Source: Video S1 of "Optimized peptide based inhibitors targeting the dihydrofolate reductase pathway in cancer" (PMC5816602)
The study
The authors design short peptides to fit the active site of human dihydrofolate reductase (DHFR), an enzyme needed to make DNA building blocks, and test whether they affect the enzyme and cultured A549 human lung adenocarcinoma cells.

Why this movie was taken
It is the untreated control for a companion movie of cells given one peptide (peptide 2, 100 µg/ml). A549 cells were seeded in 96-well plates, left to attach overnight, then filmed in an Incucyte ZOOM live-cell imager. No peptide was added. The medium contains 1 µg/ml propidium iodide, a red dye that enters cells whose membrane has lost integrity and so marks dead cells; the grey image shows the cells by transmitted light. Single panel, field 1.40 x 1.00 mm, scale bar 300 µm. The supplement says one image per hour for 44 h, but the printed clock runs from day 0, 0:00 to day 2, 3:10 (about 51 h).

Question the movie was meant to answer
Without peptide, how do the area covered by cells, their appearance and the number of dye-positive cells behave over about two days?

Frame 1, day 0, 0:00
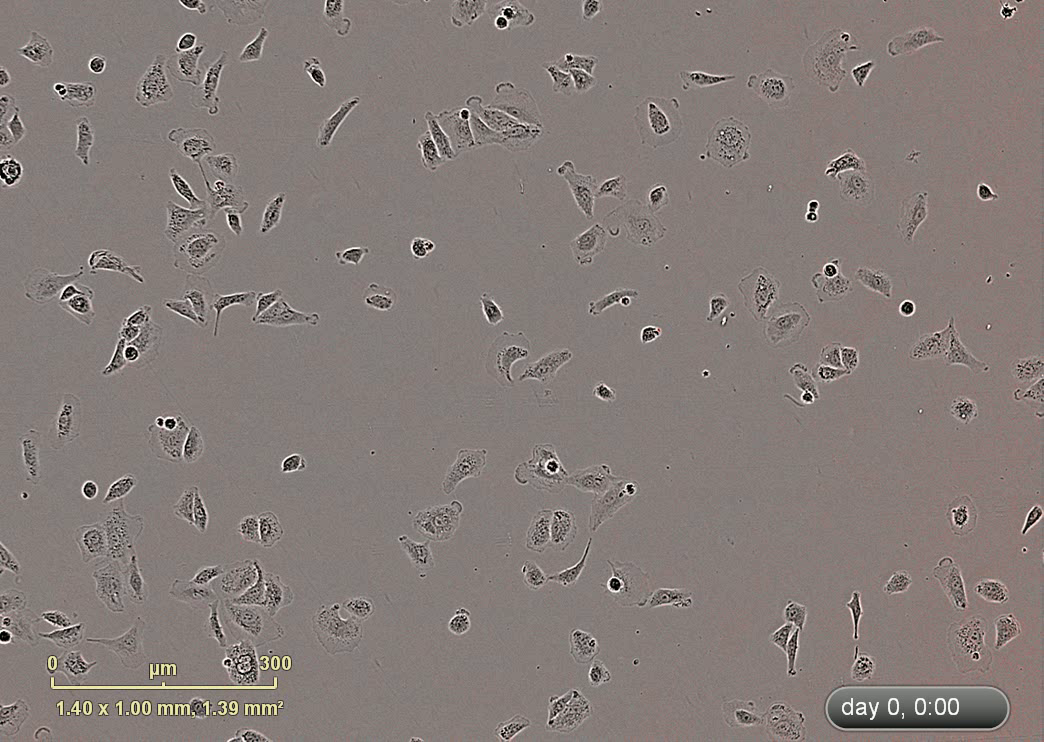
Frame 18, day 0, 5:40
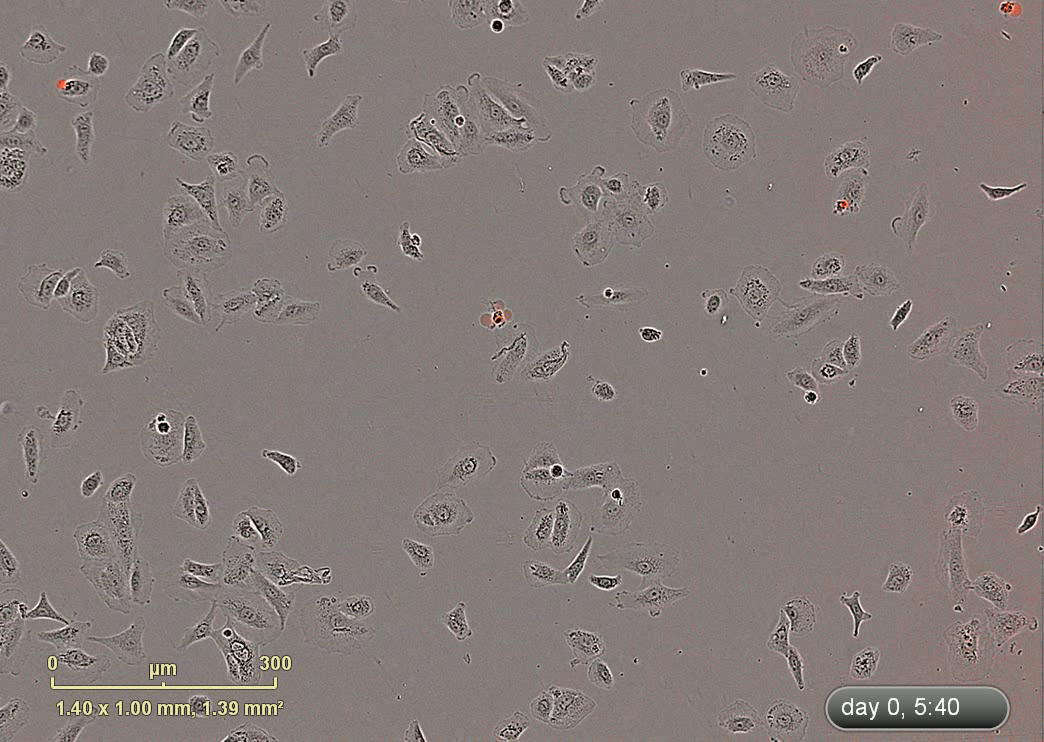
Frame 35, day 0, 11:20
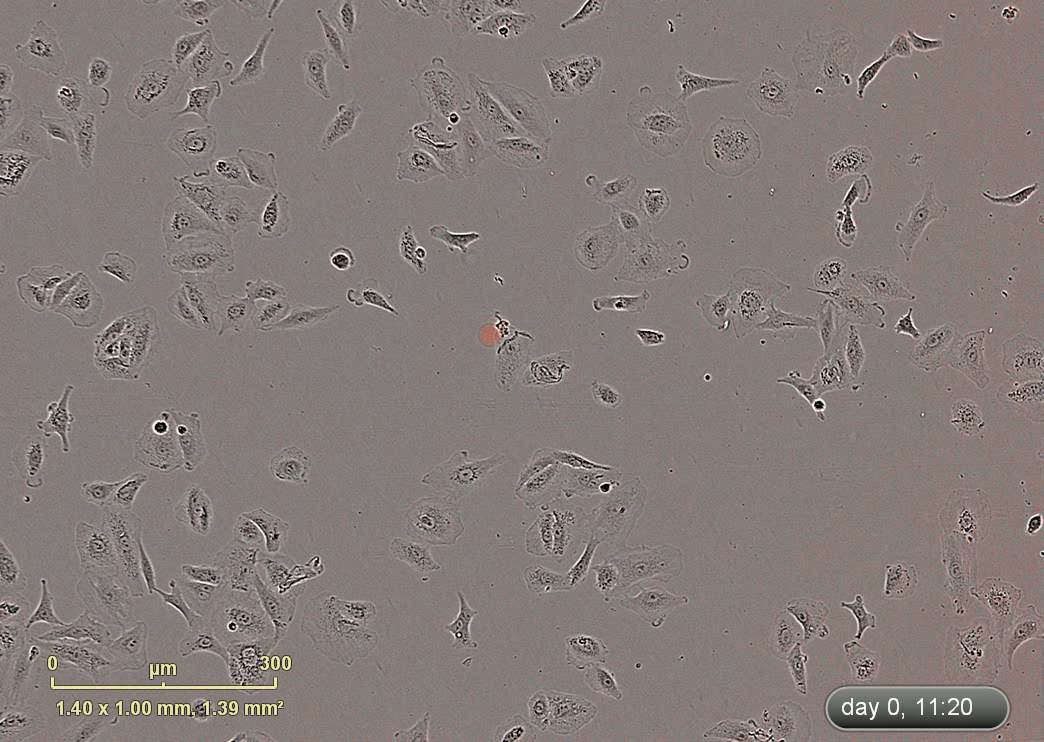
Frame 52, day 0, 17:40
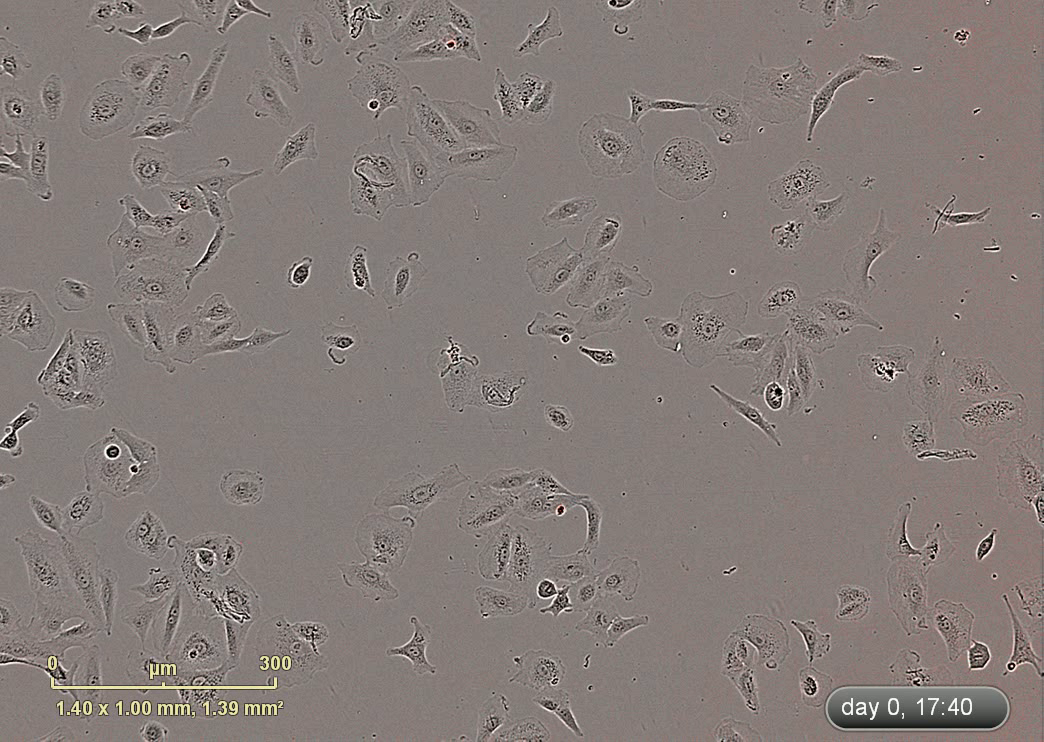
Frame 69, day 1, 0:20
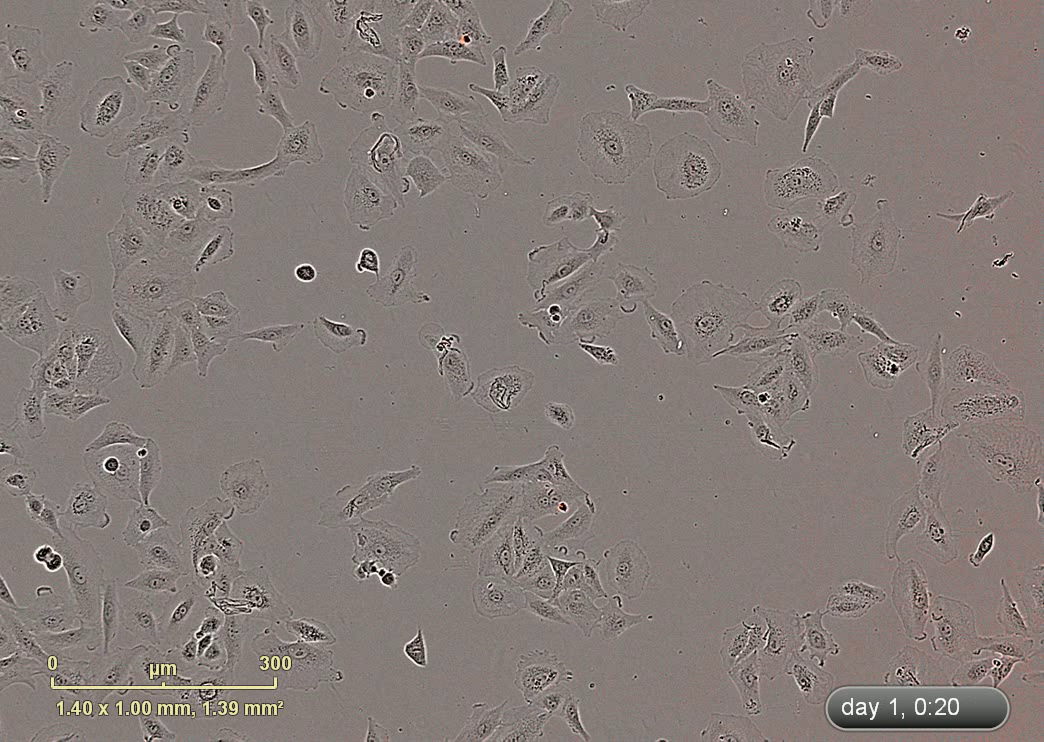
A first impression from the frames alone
A round passenger cell rides on another cell for over 40 h, briefly becomes two spheres, then re-adheres. The frames show a dye-excluding sphere on the same flat cell from the start. It appears as two similar touching spheres around frames 93-97 and as one round body by frame 101. That body elongates near frame 116 and flattens by frame 120. A549 cells normally need to spread before cycling efficiently, so a division on a neighbour's dorsal surface would be anchorage-independent division with late insertion into the layer. Division is inference: two stacked cells sliding apart, or a partly internalised cell, also fit. No division of the flat carrier is evident in the displayed frames.

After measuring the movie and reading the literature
Piggyback round cancer cell grows, divides, then settles
In one untreated lung-cancer culture, 1 of 6 round cells sitting on a neighbour roughly doubled its estimated volume over about 27 hours without spreading, became two smaller balls, and these flattened into the cell layer one after the other, about 9 and 15-17 hours later.

This is a single event: of six cell-sized round passengers picked in the first frame, one died, four spread within about 29 frames, and one did what follows. The peptide-treated film gave no repeat. No z-section or chromosome marker exists, so its exact position and mitosis itself are untested.

A refractile ball sits on a broad flat cell at frame 1 and stays with it. It does not take up the death dye, although dead bodies in the same film do. Over about 27 h it enlarges: edge diameter 13.2 to 16.8 um, a volume gain of about 1.8 to 2.0 if it is a sphere. The small ball next to it keeps its halo size, though its dark area drifts up somewhat, so some of the gain may be optical.

Between frames 75 and 76 (day 1, 2:40 to 3:10) the ball becomes a figure-of-eight. The first reader placed this at frames 93-97; those frames show the two bodies side by side after hours partly hidden one above the other. Nor do they become one. One spreads at about 12:40 on day 1, leaving the other as the apparent single ball, which flattens between 18:00 and 20:20. Host nucleus, neighbour and two new small cells are then seen together.

Division of the round cell explains growth followed by two smaller live bodies. The remaining daughter has about half the earlier volume by dark area but 0.66 by halo, and its sister could be fitted only in a few frames. Two cells stacked from the start are less likely because the larger body disappears at the split; two later frames, 80 and 82, are nearly as large and count against this argument. The neighbour divides twice, but beside the ball.

Bright halo and exit at the cell border favour the upper surface. A cell taken into its host, dividing there and leaving, fits too: inner division and escape are reported for entosis, and 4 of 13 inner cells left adherent MCF7 hosts. So the first reader's "anchorage-independent division" goes too far; "round and neighbour-held" is what is seen.

The source paper shows only viability, confluence and dye counts. A549 survive unattached, and epithelial daughters can return after dividing outside confinement. What remains new is one continuous record joining these steps. A z-stack repeat with a nuclear marker would decide.

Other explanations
1. Two cells stacked from the start that slid apart (about 6%). Stacking does hide a pair later (79-84), and 80 and 82 are nearly mother-sized. Against: progressive growth before the split, and neither fitted body afterwards reaches the 15.2 um seen before.
2. Same division, but inside the host and then released (about 30%; overlaps with the best reading on division). Documented for entosis; cannot be excluded.
3. Dying cell fragmenting (about 1%): both bodies stay dye-free while round and two small cells spread.
4. Confusion with the neighbour's daughters (about 3%): the neighbour divides at 46-47 and 89-90 beside the sphere; its plate and daughters are seen separately.
5. Focus or contrast drift making all of the growth (about 4%): the ring of the adjacent ball is flat, its mask drifts up somewhat. This would weaken the growth, not the split.

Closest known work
NEAREST: PMC9102690 (opened), entosis review: inner cells can live many hours, escape (12-18%) and sometimes divide in the host (9% MCF7, 0.8% MCF10A). Same: a round live cell held by a neighbour, division, return. Differs: inside a vacuole; not A549; no growth record in the passages read.
PMC5624876 (opened): adherent MCF7 entosis filmed hourly for 80 h; the inner cell was degraded in 9 of 13 and exited in 4 of 13. Same: long stay, then exit, in adherent culture. Differs: no inner division in the passages read.
PMC4696517 (opened): MDCK cells leave micropillar confinement to divide and daughters return. Differs: out only for mitosis.
PMC6000681 (opened): A549 on poly-HEMA aggregate and grow slowly without clear apoptosis at 72 h. Differs: bulk, clumps.
PMC12191188 (opened): stem cells complete cytokinesis in suspension and separate on replating.
PMC5505699 opened, passage search gave only references. PMC10690954 opened, not close. PMC12911202 abstract only.
LEFT AS NEW: the continuous record in one A549 cell of growth while round, division, and staggered entry of both daughters.

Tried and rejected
Single-pass tracking failed at the stage jump and was replaced. The stacked-pair and focus rivals were tested by size before and after and by the neighbouring ball; both are weakened, not abolished. My earlier wording "each product half the mother" was too strong: only one daughter was measured alone, and the halo ring gives 0.66. My earlier denominator was vague; a dense montage gives 1 of 6. A two-body event in Video S2 near frames 70-92 is a blebbing cell joined by another moving in, both later dye-positive, so not a repeat. The first reader's refuter (two bodies before 93) is literally met at 76-78 and 85-88; I read it as an earlier division.

